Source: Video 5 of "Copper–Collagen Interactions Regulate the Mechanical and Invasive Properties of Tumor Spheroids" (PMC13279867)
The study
The authors grow human glioblastoma cells (U251-MG) into 3D spheroids inside a type I collagen gel (6 mg/mL) in a microfluidic chip. They add copper(II) chloride to the culture medium, either from the start or from day 6, once spheroids have formed, and study spheroid growth, shape, protrusions and cell markers.

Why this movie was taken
It belongs to the live imaging of spheroid protrusions. The text does not describe Video 5 individually. It is probably a spheroid given copper from day 6, at 0.025 or 0.01 mg/mL, but the exact condition is unsure. Single brightfield view, 40X, 37°C and 5% CO2, with no fluorescent marker, so grey levels report only optical contrast. Time-lapses were taken around day 9, one image every 20 min for 12 h according to the methods (37 frames fit this; a figure legend instead gives 2 min between its example images). Scale bar 20 µm; no clock is printed.

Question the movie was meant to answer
How do the spheroid and any protrusions at its edge behave over time, including their length and how long they last?

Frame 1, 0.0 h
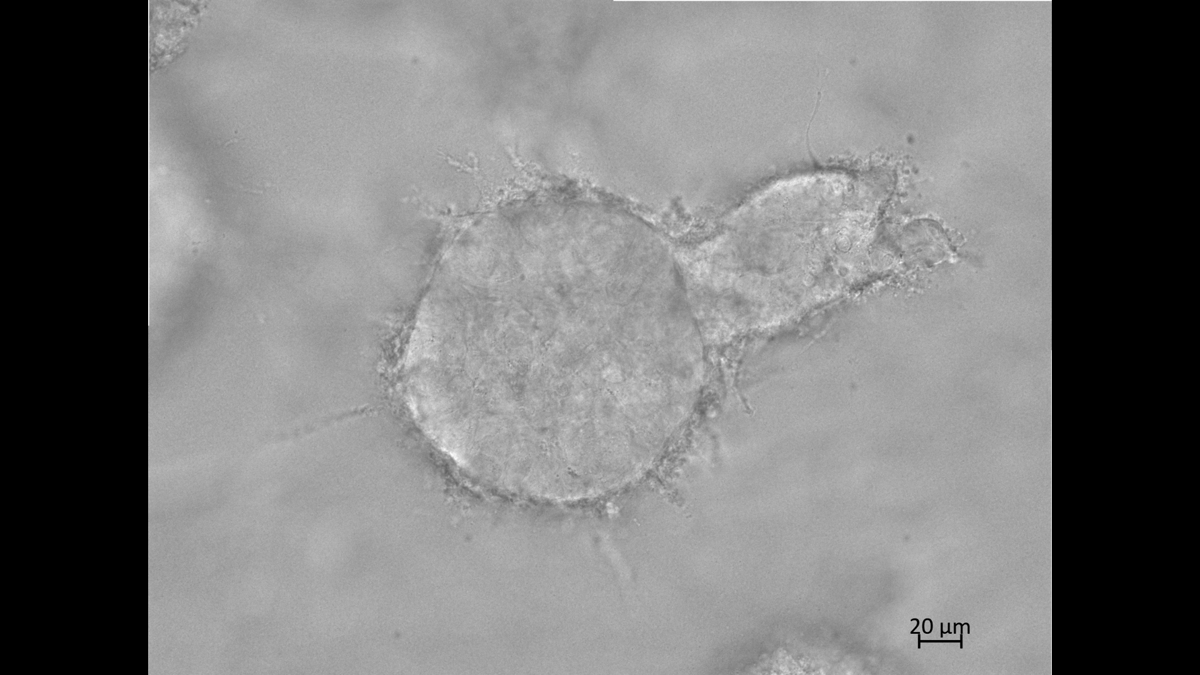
Glioblastoma cells have grown into a compact, multicellular spheroid inside dense type I collagen. The cells of such a mass hold to one another through adhesions, while those at the rim grip the surrounding fibres through integrins. In other work, glioma cells probe collagen with actin-based protrusions, and some also extend long, microtubule-containing processes called tumor microtubes. Copper could alter this behaviour through the cells (it is a cofactor for lysyl oxidase and feeds kinase signalling) or through the collagen itself; the movie follows the edge but cannot separate these routes.

At the start, the main body is about 135 µm across, with a smooth, taut boundary and no individually resolvable cells, which suggests strong cohesion or confinement by the gel. A tapering lobe almost 100 µm long is joined to one side, ending in a small bud; it could be collective outgrowth or a second spheroid that fused. Short, branched, beaded projections and granular material fringe much of the rim, some probably cell processes and some perhaps shed vesicles or debris. Longer processes already exist: a thin, curved one of roughly 45 µm on the lobe, and a straighter one of at least 50 µm opposite it that fades out of focus, so its true length is uncertain. Whether they are growing or stable cannot yet be told.

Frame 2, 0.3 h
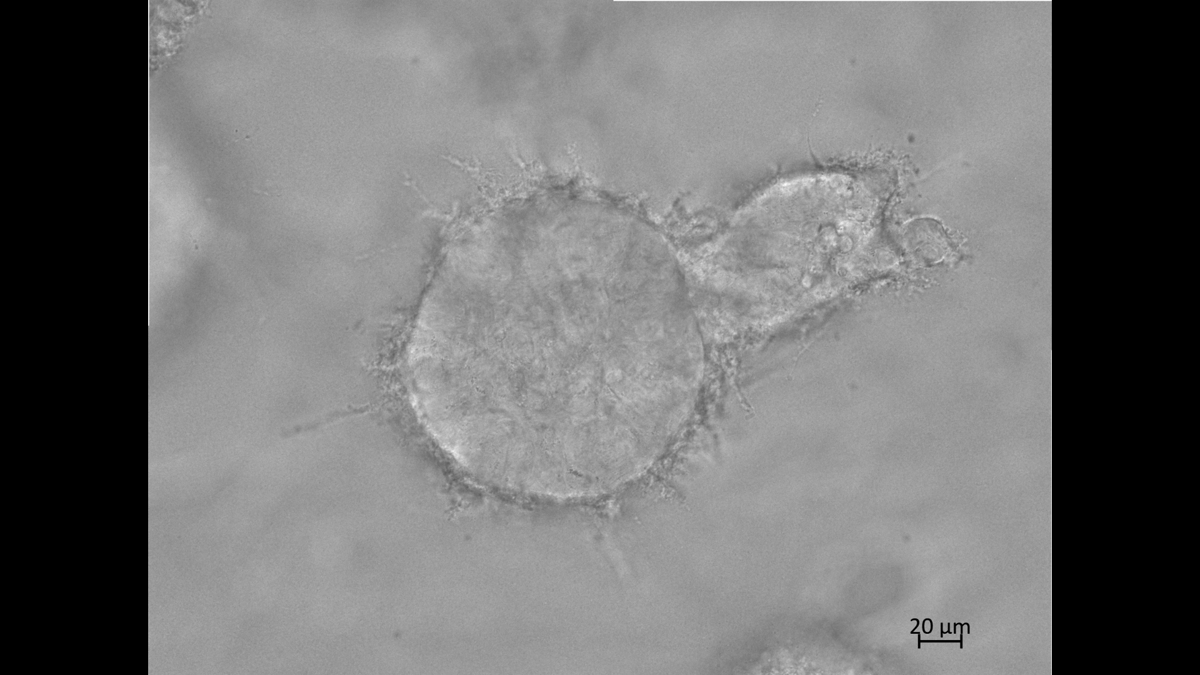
The rim cells are remodelling their protrusions within 20 minutes while the spheroid body holds its size and outline, so the activity is at the cell-collagen interface. The curved process on the lobe now reads as about 30 µm rather than 45 µm. Near the terminal bud, a thin, straight process of roughly 25 µm has appeared. If both changes are real, they imply rates near or above 1 µm/min, which fits actin-driven extension and withdrawal better than slow matrix deformation. The long process opposite the lobe now has a distinct end about 40 µm out and its faint distal stretch is gone; it may have retracted, but a small focus shift could produce any of these length changes.

Several spikes along the upper rim are also longer or clearer, which favours living protrusions over debris there. The bud looks rounder, and a rounded bulge has appeared in the notch between body and lobe, possibly a bleb or a rounded cell.

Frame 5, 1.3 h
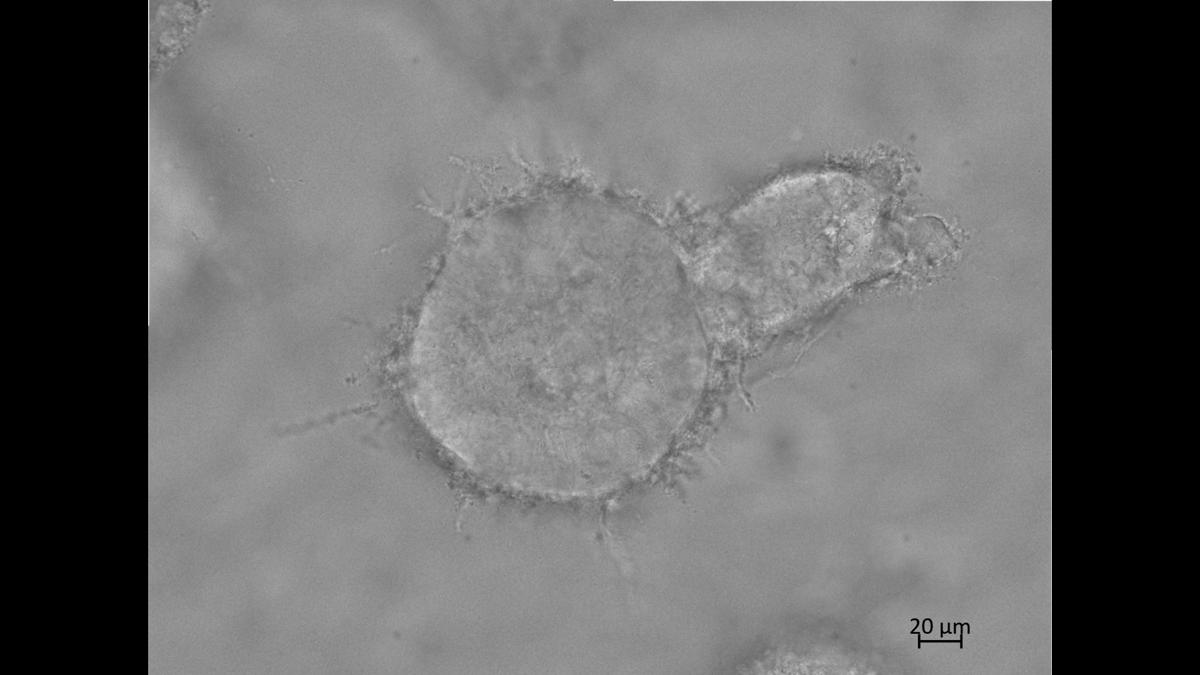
The rim cells now show two kinds of protrusion: ones that turn over within an hour and ones that persist. The curved process on the lobe and the straight one near its bud are both gone. On the main body's upper flank, a process held at roughly 25-30 µm, then drew back and forked near its base late in the hour, which suggests actin-driven withdrawal and re-branching.

A thin strand grows out from the underside of the lobe instead of shrinking: its free tip advances in steps toward the short process at the lower notch, taking it from about 15 to 40 µm, or roughly 0.3-0.4 µm/min. The process beneath the body has advanced about 10 µm. The long process opposite the lobe persists, its tip edging out a few micrometres to about 50 µm, so its apparent shortening earlier was probably a focus change. Such stability could reflect microtubule support or firm collagen adhesion, but brightfield cannot show either.

The rounded bulge in the notch lost its sharp outline over 0.7-1.0 h and has now faded; it stayed recognisable for at least 20-40 minutes, long for a typical bleb. The body holds its size, so the cells are probing the gel without visible collective invasion.

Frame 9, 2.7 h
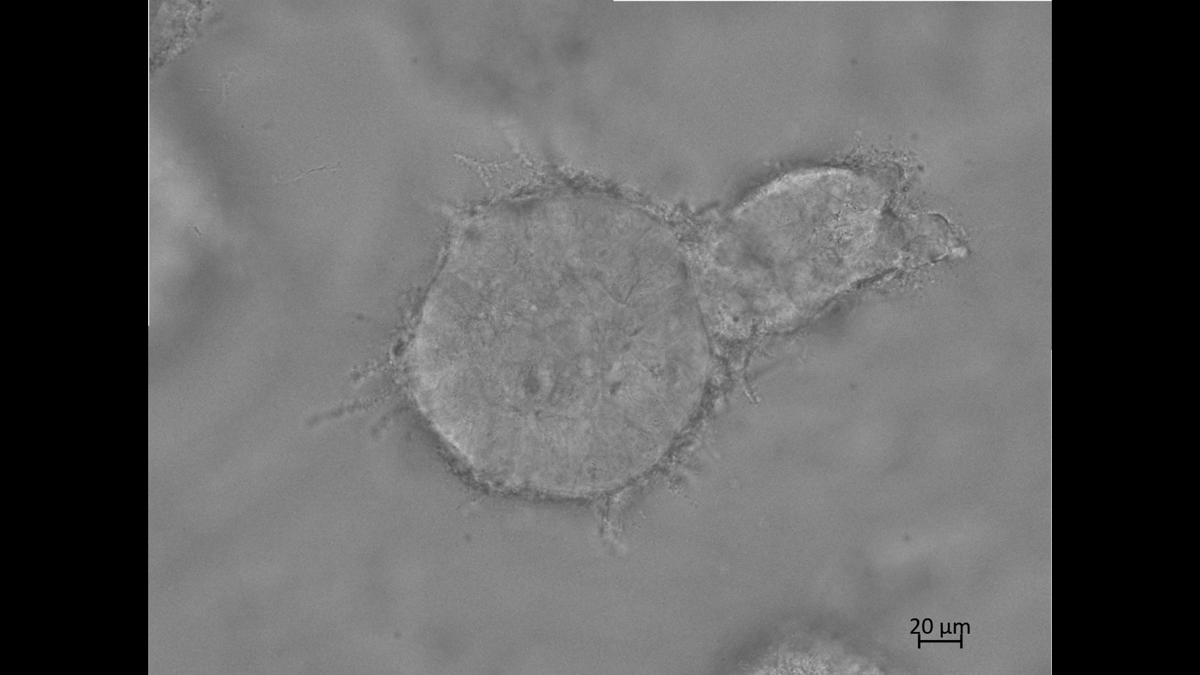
The rim cells end this interval withdrawing more than they extend, although some first grow. Just above the long process opposite the lobe, a beaded process emerges after 1.3 h, reaches about 30 µm by 2.0 h and is back to roughly 15 µm by 2.7 h, a full cycle of extension and withdrawal that fits actin-driven probing. The long process itself, which had looked stable, shortens stepwise from roughly 55 to 45 µm, about 0.1-0.2 µm/min. That is much slower and would fit gradual loss of adhesion or cytoskeletal support, though neither is visible. So its persistence does not mean a fixed length. The process beneath the body has also drawn back to about 25 µm and looks stouter, and the strand under the lobe has largely gone by 2.0 h; a focus shift may exaggerate these losses.

Withdrawal is selective: the short process at the lower notch keeps its place for the whole interval, and a branched one persists on the upper flank. A remote strand in the gel lengthens to about 30 µm and changes its branching, so it is probably a process of a neighbouring spheroid and not a collagen fibre. The terminal bud takes on a more pointed end, probably through contraction or rearrangement of its cells. The main body keeps its size, with no visible collective invasion.

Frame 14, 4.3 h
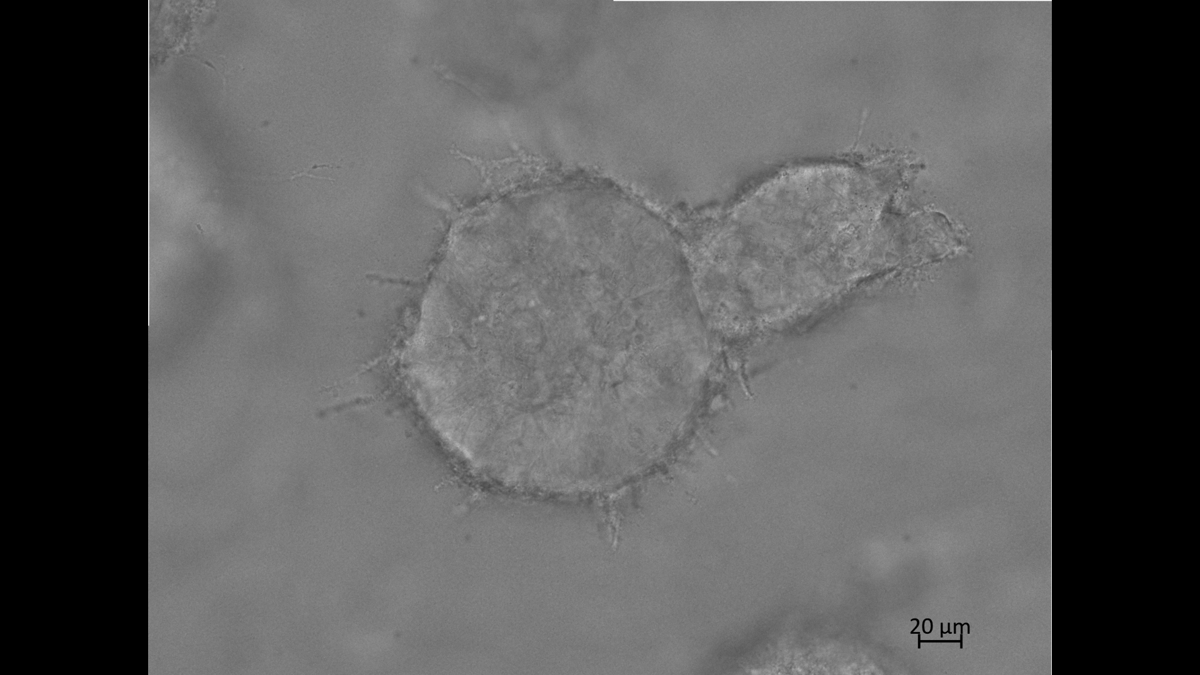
The rim cells have swung back from net withdrawal to extension, most strongly at the top of the body, where one process more than doubles in length. It stands roughly 20 µm off the rim at 2.7 h and reaches about 30 µm by 3.3 h and 50-55 µm by 4.0-4.3 h, around 0.4 µm/min. In other cancer spheroids embedded in collagen, long protrusions extend and retract at about 21-25 µm per hour and need integrins to grip the fibres (PMC10605924), so the rate fits a cell-driven process; its middle part lies out of focus, so the length is approximate.

On the flank facing away from the lobe, a straight process appears by 3.3 h at roughly 15-20 µm and reaches about 25 µm. Just below it, a thin, beaded process lengthens to about 35 µm beside the older long one, whose tip has barely moved, so its slow retraction has stalled. On the lobe, a process already visible at the start of the interval rises to nearly 20 µm. These probably reflect actin-driven extension along the collagen.

The short process at the lower notch still persists, now for over 4 h, while the one beneath the body keeps its length but becomes slimmer and tapered. The remote strand lengthens further and forks, as a living process would. The spheroid body keeps its size, so protrusive activity still has not become visible collective invasion.

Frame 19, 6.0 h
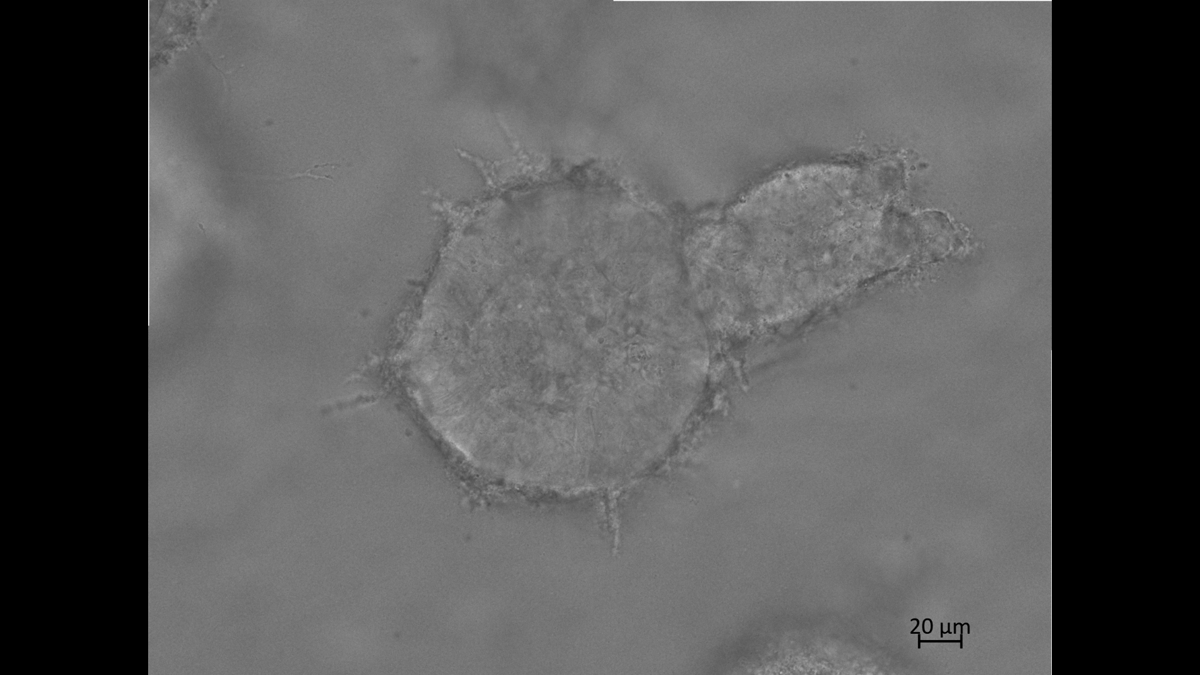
The rim cells shift from extension to a broad withdrawal, with the longest new processes collapsing first. The process at the top of the body peaks near 55 µm at 4.7-5.0 h, loses about 20 µm within 20 minutes (roughly 1 µm/min) and stands only about 20-25 µm off the rim by 6.0 h. The lobe's process first lengthens and bends to about 35 µm at 5.3 h, then is down to a stub by 6.0 h. The straight process facing away from the lobe also shortens to a stub, giving it a life of about two and a half hours. Loss of grip on the collagen followed by contraction would explain such abrupt shortening; focus changes may exaggerate it.

The beaded process puts out a side branch of about 10 µm that turns toward its older neighbour and overlaps it at 5.0-5.3 h, then is lost by 6.0 h as the whole process falls from about 35 to 20 µm. The older one barely moves throughout. Whether the two touched or only crossed at different depths cannot be told, but such uneven behaviour over tens of micrometres suggests local control by adhesion or cytoskeleton.

The process beneath the body persists, slim and about 30 µm long, and the lower-notch one remains but is slightly shorter. Near the body-lobe junction a rounded contour emerges, perhaps a cell rearranging or coming into focus. The body keeps its size, so probing remains uncoupled from visible invasion.

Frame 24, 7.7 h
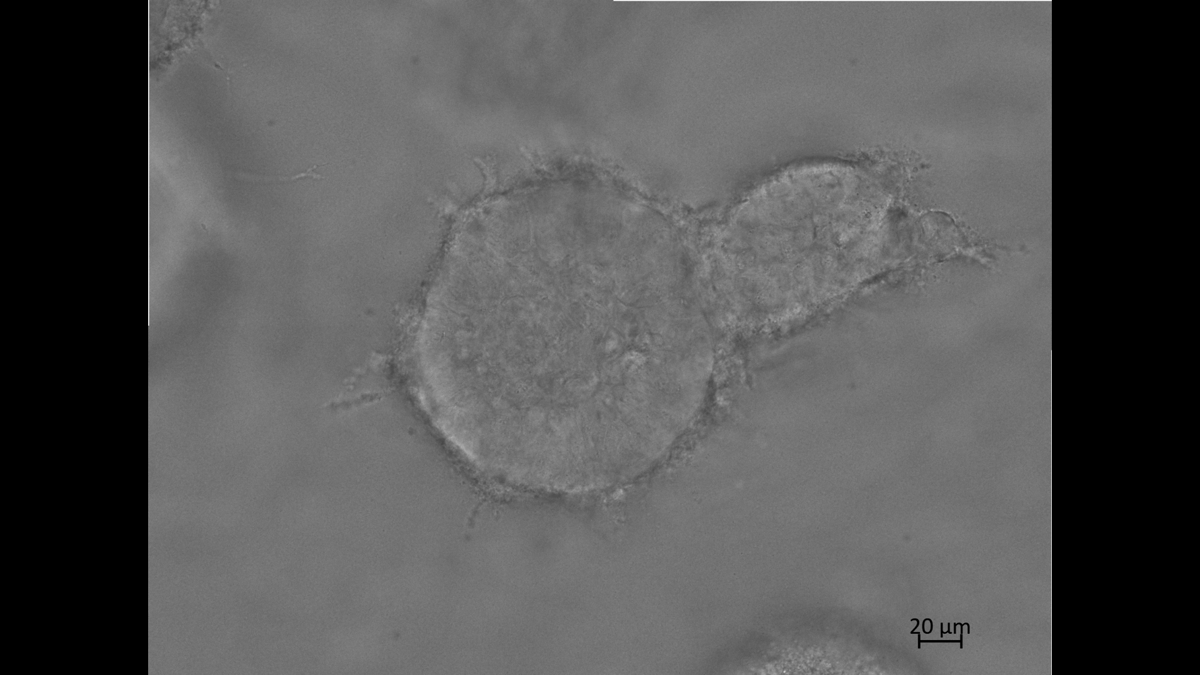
The rim cells are moving their protrusive activity to the far tip of the lobe and to the flank opposite it while giving up processes elsewhere. The bud's cells draw it into a point, then send out a thin, forked process that advances about 20 µm in stages, roughly 0.2 µm/min on average, probably actin-driven extension along collagen. Opposite the lobe, the beaded process that had withdrawn to about 15 µm by 6.3 h grows again, angling toward the older long process. By 7.7 h its fine tip appears to run along the older one's end, while the older process itself does not lengthen.

The long-lived process beneath the body, in contrast, loses most of its length between 7.0 and 7.3 h, a drop of around 15 µm that fits release of adhesion and rapid withdrawal better than slow matrix change. The lower-notch process is now barely distinguishable, and the once-long process at the top of the body is lost. On the upper flank a process of about 20 µm stands out at 6.7 h and is drawn back by 7.0 h. A new process of about 15 µm appears farther along the lower rim by 7.0 h.

The remote forked strand reshapes its tip, strengthening the case that it belongs to a neighbouring spheroid. Inside the body, small rounded contours come and go, possibly vacuoles or a rounded or dying cell. Overall size is unchanged.

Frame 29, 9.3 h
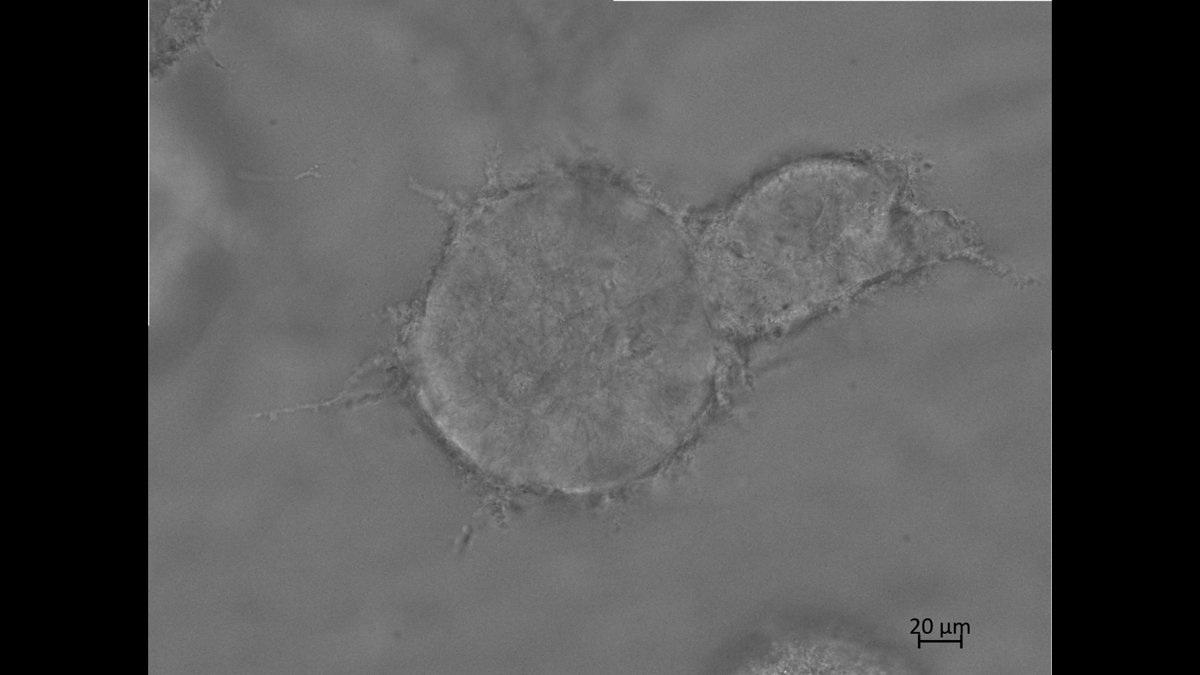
The rim cells have returned to extension, most strongly in the beaded process opposite the lobe, which meets the line of the older long process, passes its end and grows far beyond it. Measured from its own root, it lengthens from roughly 40 to 70 µm. The older process does not regrow: it stays a separate, blunt shaft that shortens by several micrometres to about 20 µm. The extension is continuous with the beaded process by 9.0 h; at 8.0 h the join is less clear. It moves in bursts: over 20 µm by 8.0 h (about 1 µm/min), a slip back of about 5 µm, two further advances, then a near-stall from 9.0 h. That rhythm fits actin-driven growth with intermittent grip on collagen. The older shaft, or the collagen it grips, may guide the newcomer, though contact cannot be told from overlap.

At the lobe tip, the bud's rounded contour flattens into a taper and one fork branch is lost, while the remaining beaded process reaches about 30 µm. A process of roughly 20 µm rises on the upper flank by 8.3 h and persists. Along the lower rim, the process that arose by 7.0 h grows to almost 30 µm, about 50 µm from the site where the earlier one withdrew, so it is a separate process; its distal piece finally looks detached, through thinning, breakage or focus. Body size remains unchanged.

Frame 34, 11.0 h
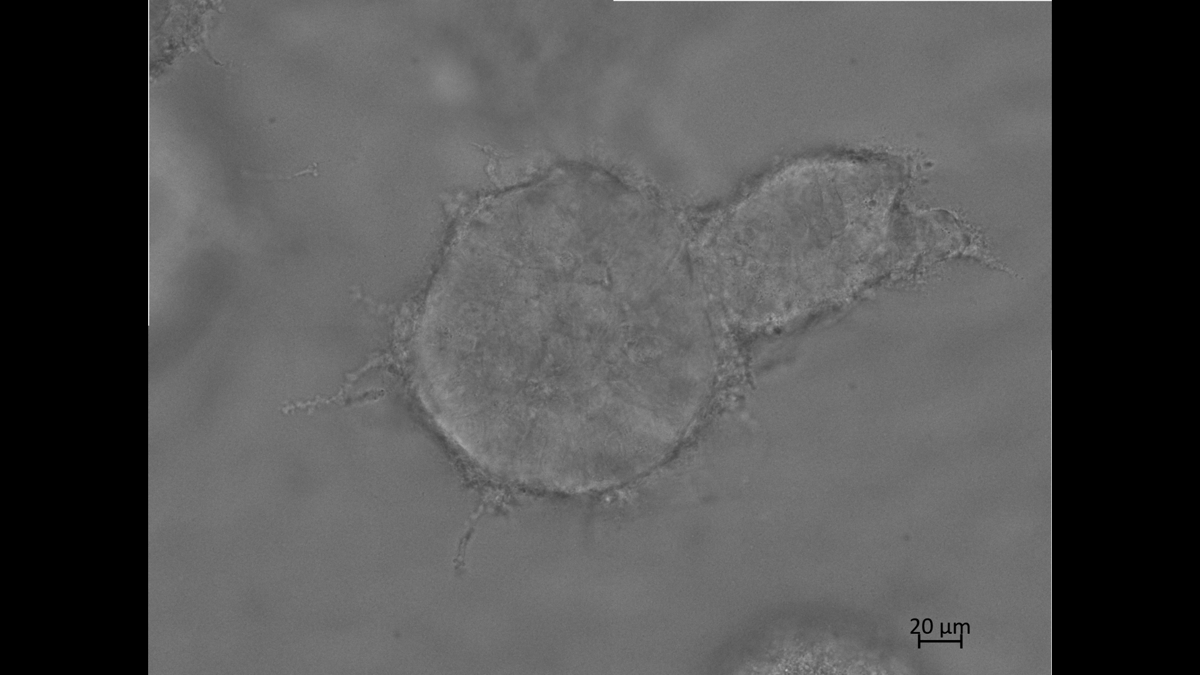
The rim cells push the beaded process opposite the lobe to its greatest reach so far, then quickly give it up. Measured from its own root, it extends from about 70 to 80-85 µm by 10.3 h, slips back slightly by 10.7 h, then loses around 25 µm by 11.0 h, over 1 µm/min. The remaining length looks thicker and more beaded, as if membrane and cytoplasm bunched up when its tip lost grip on the collagen, which favours true withdrawal over defocus. The older shaft beneath it holds at about 20 µm through both the extension and the collapse, so the two neighbours are controlled separately even where they run side by side.

Elsewhere the cells act independently. The lobe-tip process shortens by roughly 10 µm after 10.3 h, and an upper-flank process withdraws within about 40 minutes, while its neighbour bends and forks. A new process appears above the beaded one. Beneath the body, the lower-rim process advances by up to 10 µm, mostly by 10.3 h, then holds; it is now continuous, so its apparent separation at 9.3 h was probably thinning or focus, not breakage. Body size is unchanged.

